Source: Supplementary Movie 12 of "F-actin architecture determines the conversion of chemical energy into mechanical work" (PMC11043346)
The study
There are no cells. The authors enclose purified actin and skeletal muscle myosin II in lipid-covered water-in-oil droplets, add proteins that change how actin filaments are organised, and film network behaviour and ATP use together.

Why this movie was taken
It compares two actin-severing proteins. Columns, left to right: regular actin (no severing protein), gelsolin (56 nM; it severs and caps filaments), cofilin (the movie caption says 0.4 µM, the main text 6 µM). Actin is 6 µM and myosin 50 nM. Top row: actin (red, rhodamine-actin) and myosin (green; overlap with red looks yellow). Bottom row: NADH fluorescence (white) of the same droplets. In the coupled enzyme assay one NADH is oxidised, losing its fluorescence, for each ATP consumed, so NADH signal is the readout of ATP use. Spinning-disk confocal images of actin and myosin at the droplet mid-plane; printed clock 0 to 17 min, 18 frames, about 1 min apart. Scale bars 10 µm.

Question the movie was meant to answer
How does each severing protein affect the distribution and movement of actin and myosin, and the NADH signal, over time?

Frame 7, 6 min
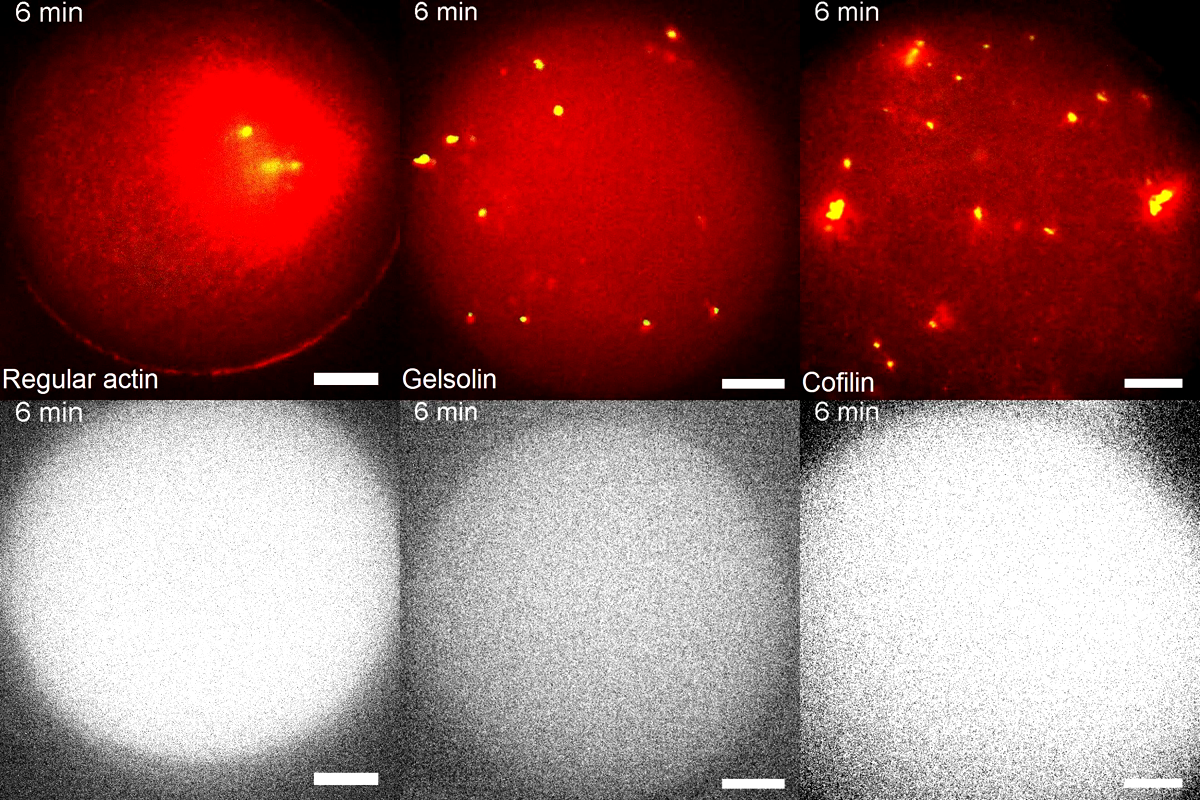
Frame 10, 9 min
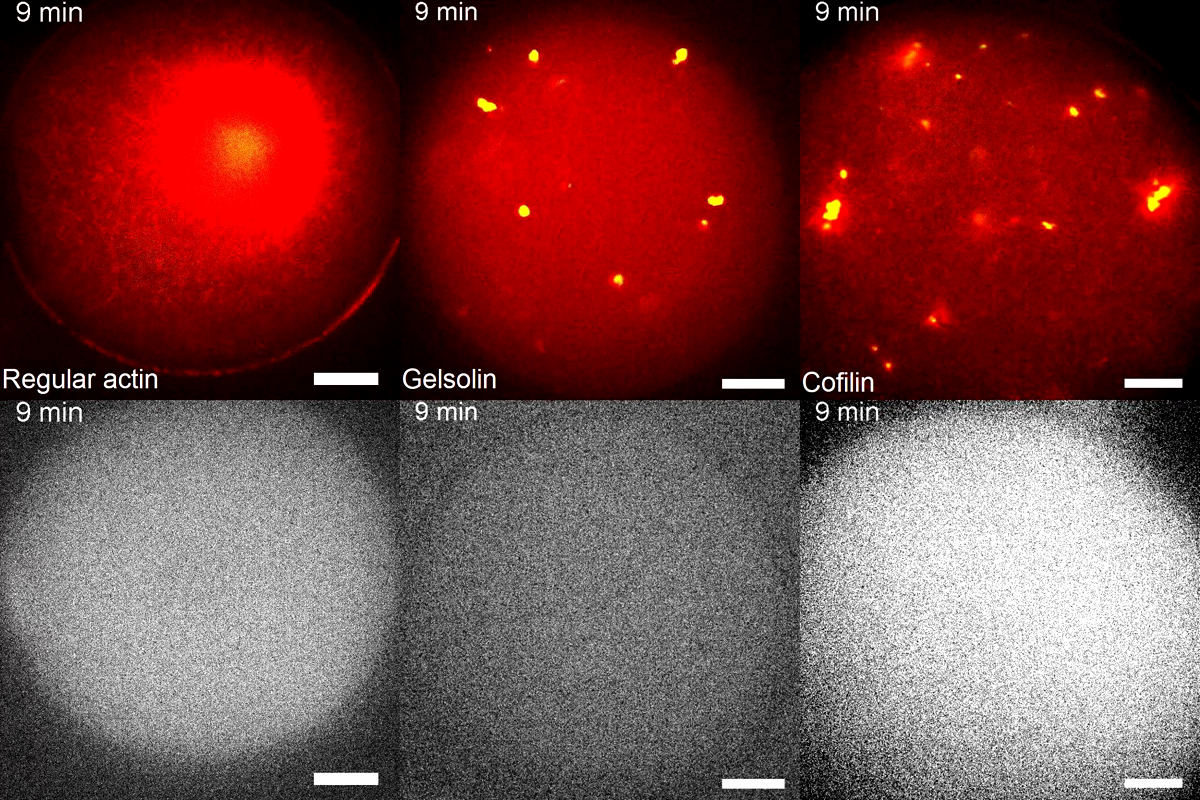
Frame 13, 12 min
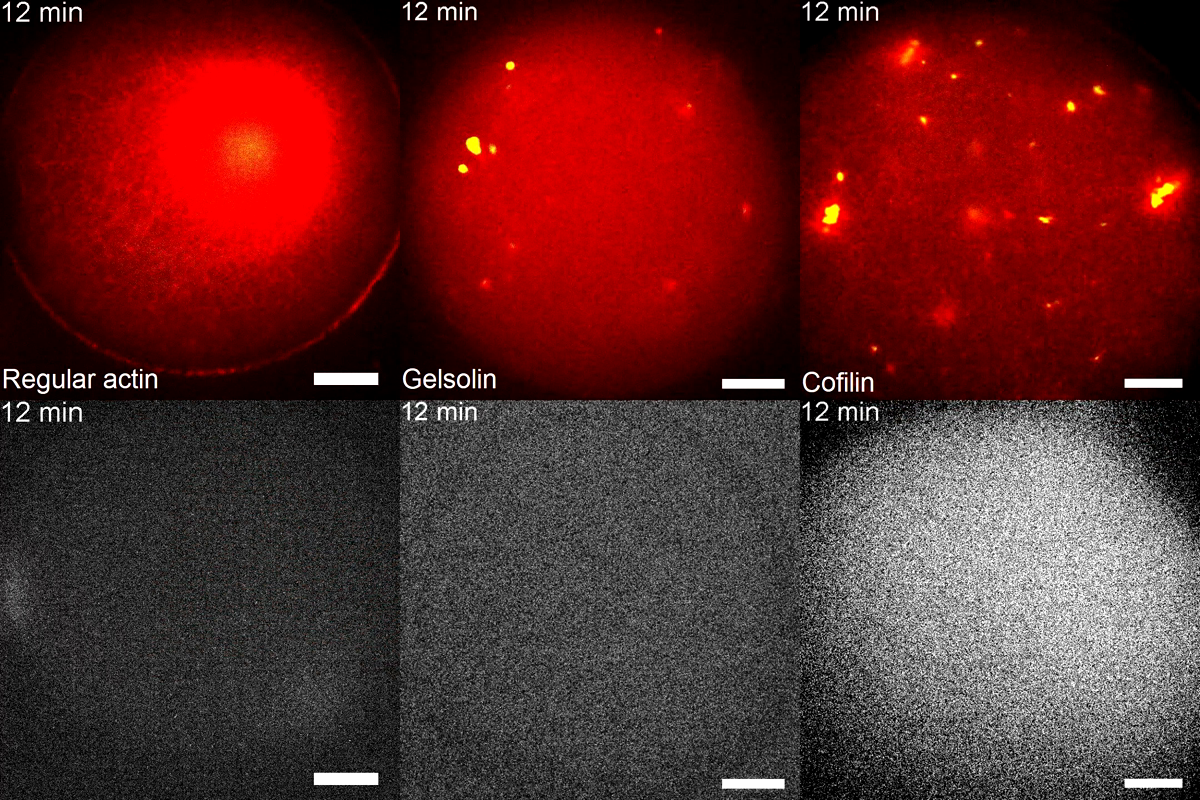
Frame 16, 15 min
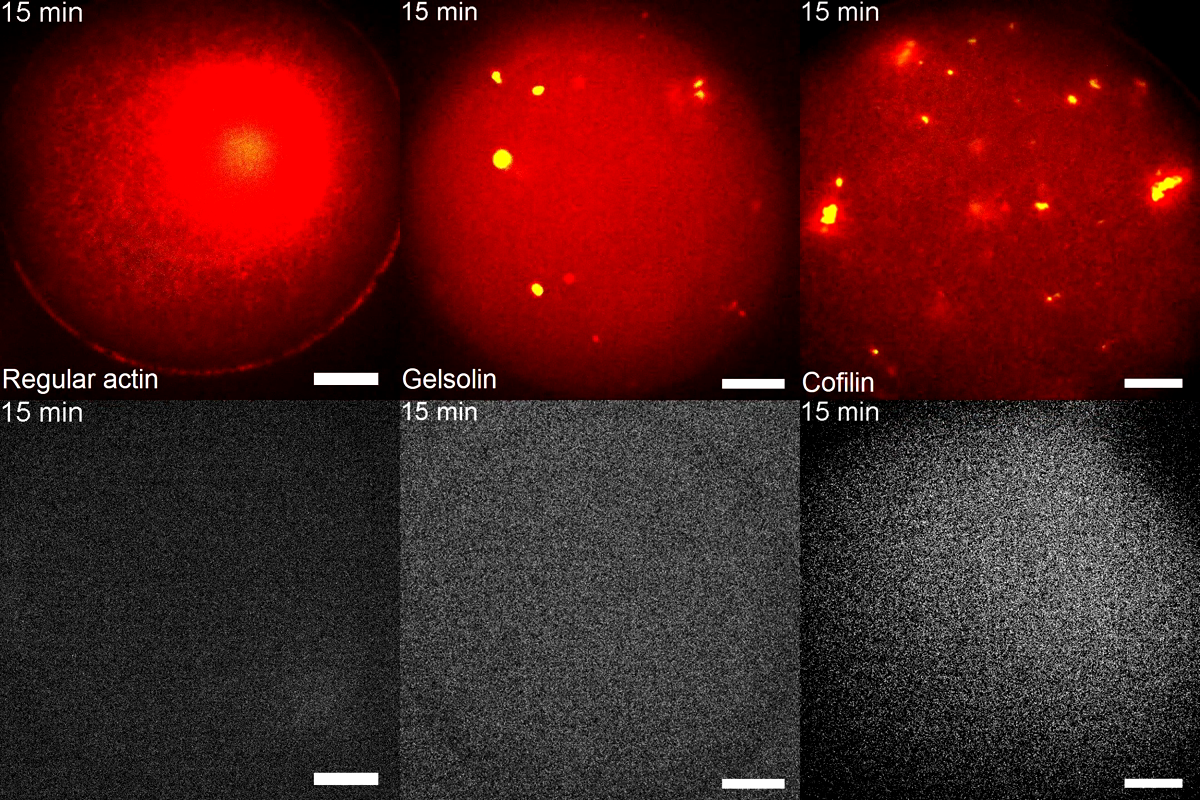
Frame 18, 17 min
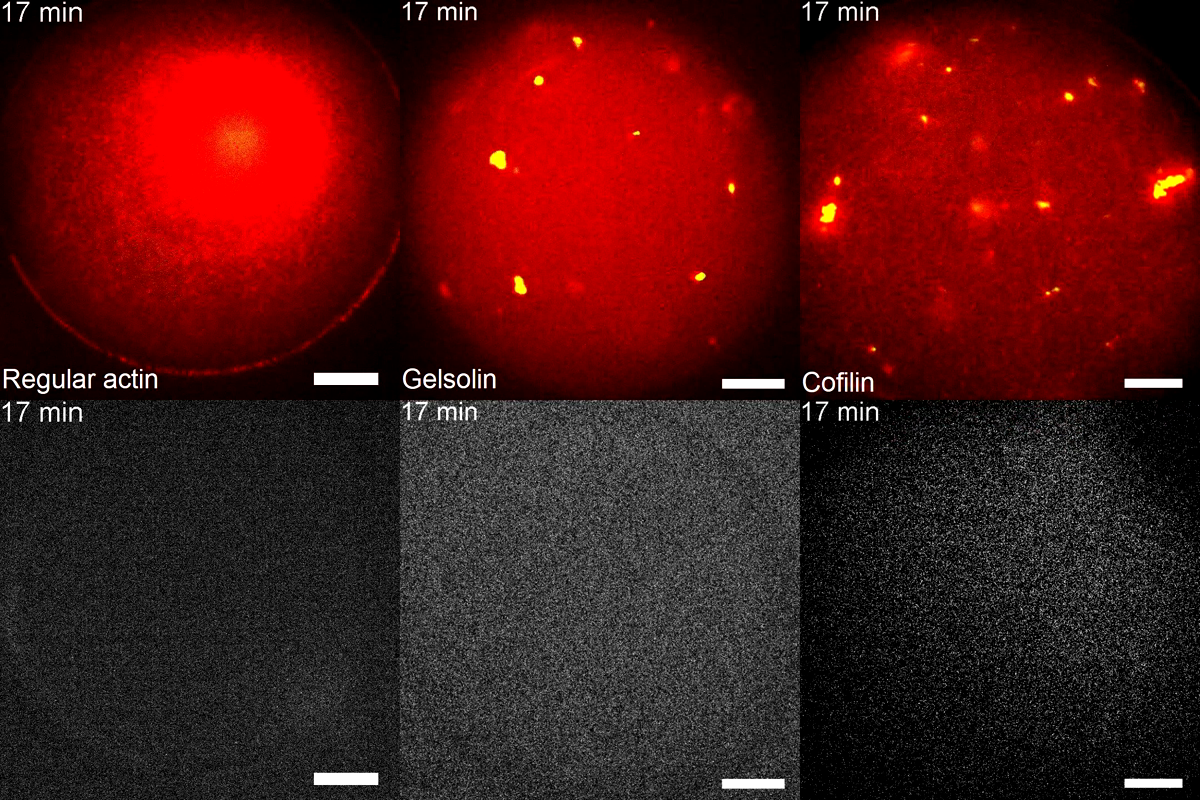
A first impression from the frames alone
Compact myosin foci give way to a broad, dim myosin core that never sharpens again. Seen: foci at 3-4 min are small and intensely myosin-rich. From 5-8 min they give way to a diffuse core roughly 8 µm across with much weaker myosin signal, which stays that size and brightness to 17 min. Foci in the gelsolin and cofilin droplets stay compact. Inference: if most motors had been gathered into a core this small within a droplet about 60 µm wide, the core should be very bright. The dimness suggests that foci loosened into individual motor filaments spread through dense actin, that much myosin was released to solution, or that the brightest part lies outside the focal plane. Redispersed motors would have more actin within reach, which could help explain why NADH falls steeply after visible contraction ends.

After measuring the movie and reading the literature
Bright myosin spots fade as actin contracts
In four of four separate droplets with standard ATP and 25-50 nM myosin, the sharp bright myosin spots disappear from the single imaged plane as the actin contracts, but one plane cannot show whether they come apart or simply move out of view.

What cannot be tested comes first: only one plane was filmed and the myosin display is clipped at both ends, so these files cannot show whether the motors dispersed.

What is seen is that sharp myosin spots leave the imaged plane. In the regular-actin droplet the saturated area is steady to 4 min, collapses at 5, partly returns at 6, and is zero from 8 min. A smooth blob about 7 um wide remains at the centre of the condensed actin. Contrary to the first reader it is not constant: its displayed brightness falls by more than half by 20 min, with reversible swings, and it narrows. Spots in the gelsolin and cofilin droplets persist. The related claim that NADH falls steeply after contraction ends is largely display clipping; published curves fall from the start.

Movies 1, 3 and 13 reuse this droplet. Counting separate droplets at standard ATP and 25-50 nM myosin, spots disappear in 4 of 4. They remain in 1 of 1 contracted droplet at 1 mM ATP and 1 of 1 with phalloidin. At 12.5 nM myosin some spots remain in 2 of 2, one of them with strongly brightening actin, so the loss is not general. The discrete core occurs in 1 of 4.

For dispersal: one Movie 2 spot stays almost in place, shows an inward tail and dims without obvious blurring, while diffuse green in the mass rises. Against it: that is one spot in a block-compressed movie; diffuse green barely rises in Movie 4; that droplet had few spots and looks blurred; with blebbistatin spot area halves without gross contraction; and in the main movie spots plainly re-enter the plane at 6 min. A pile of spots above or below the plane explains the smooth, flickering core as well, and the authors warn of z-contraction. I put these two at about 40% each. Rhodamine bleed-through is less likely, since the core dims as actin condenses. Bleaching is too gradual, and ATP exhaustion too late, to remove the spots.

The paper prints both contrasting end states (Fig. 1f, Supplementary Fig. 14A) without comment on spots in the passages I read, and proposes that actin turnover relaxes load on myosin. Figs 2-3 and several supplementary pages were not viewed. The nearest paper opened, PMC3545444, shows ATP-dependent formation of foci on membranes, not their loss. Eight searches covered open papers only. Z-stacks of standard and phalloidin droplets with unclipped myosin signal would decide.

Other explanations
B (about 40%): foci converge on the 3D centre of the mass, outside the plane; the core is their out-of-focus light. For: foci re-enter at 6 min; smooth round core with reversible swings; authors state that mid-plane imaging with z-contraction makes structures appear suddenly. Against: 4 of 4 droplets lose them; the Movie 2 focus dims without visibly blurring into a disc. My focus gauges could not decide (ring tracking failed; texture r = 0.05).
C (about 10% as the whole core): rhodamine bleed-through from the densest actin. For: core at the actin centre. Against: core falls 127 to 40 while saturated actin area grows about 21,800 to 25,400; green is 0 away from foci in the 1 mM ATP mass and about 0 with actin only. Display scaling may differ, so not excluded.
D (<5% for foci loss): photobleaching. Abrupt loss, and foci persist in gelsolin, cofilin and phalloidin droplets. It may contribute to later core dimming and to the blebbistatin decline.
E: release to solution. Untestable: green outside falls 15.5 to 0.9 but is near the clipping floor.
F (<5%): ATP exhaustion. Foci go by 8 min; NADH reaches its floor at about 13 min.

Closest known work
Nearest opened: PMC3545444, Vogel et al. 2013 (opened by keyword): myofilaments form actomyosin foci on membrane-bound actin only at 0.1-1 uM regenerated ATP; processive motion is barely visible at high ATP. Same: ATP level sets how firmly myosin filaments hold and gather actin. Differs: flat membrane, micromolar ATP, foci formation rather than loss. Left as new: disappearance of foci from view inside a contracted mass at millimolar ATP, and their persistence with phalloidin or lower ATP, if it is dispersal. PMC7349012 (opened by keyword): clusters in emulsion droplets merge and move for over an hour; no dispersal in the passages read. PMC11043346 (opened): source, prints the end states. Abstract only: PMC6171965 (simulated asters form and disassemble), PMC5584170 (clusters without actin turnover, reversed by stabilising actin; opposite direction).

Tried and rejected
Movies 1, 3, 13 as repeats: same droplet. Integrated green as myosin mass: clipped at both ends. Droplet-edge ring as focus gauge: failed, peak jumped between false positions. Actin texture as focus gauge: no dip when the core dims, but too blunt to exclude a few um of drift. Late NADH acceleration: not supported, display clipping.

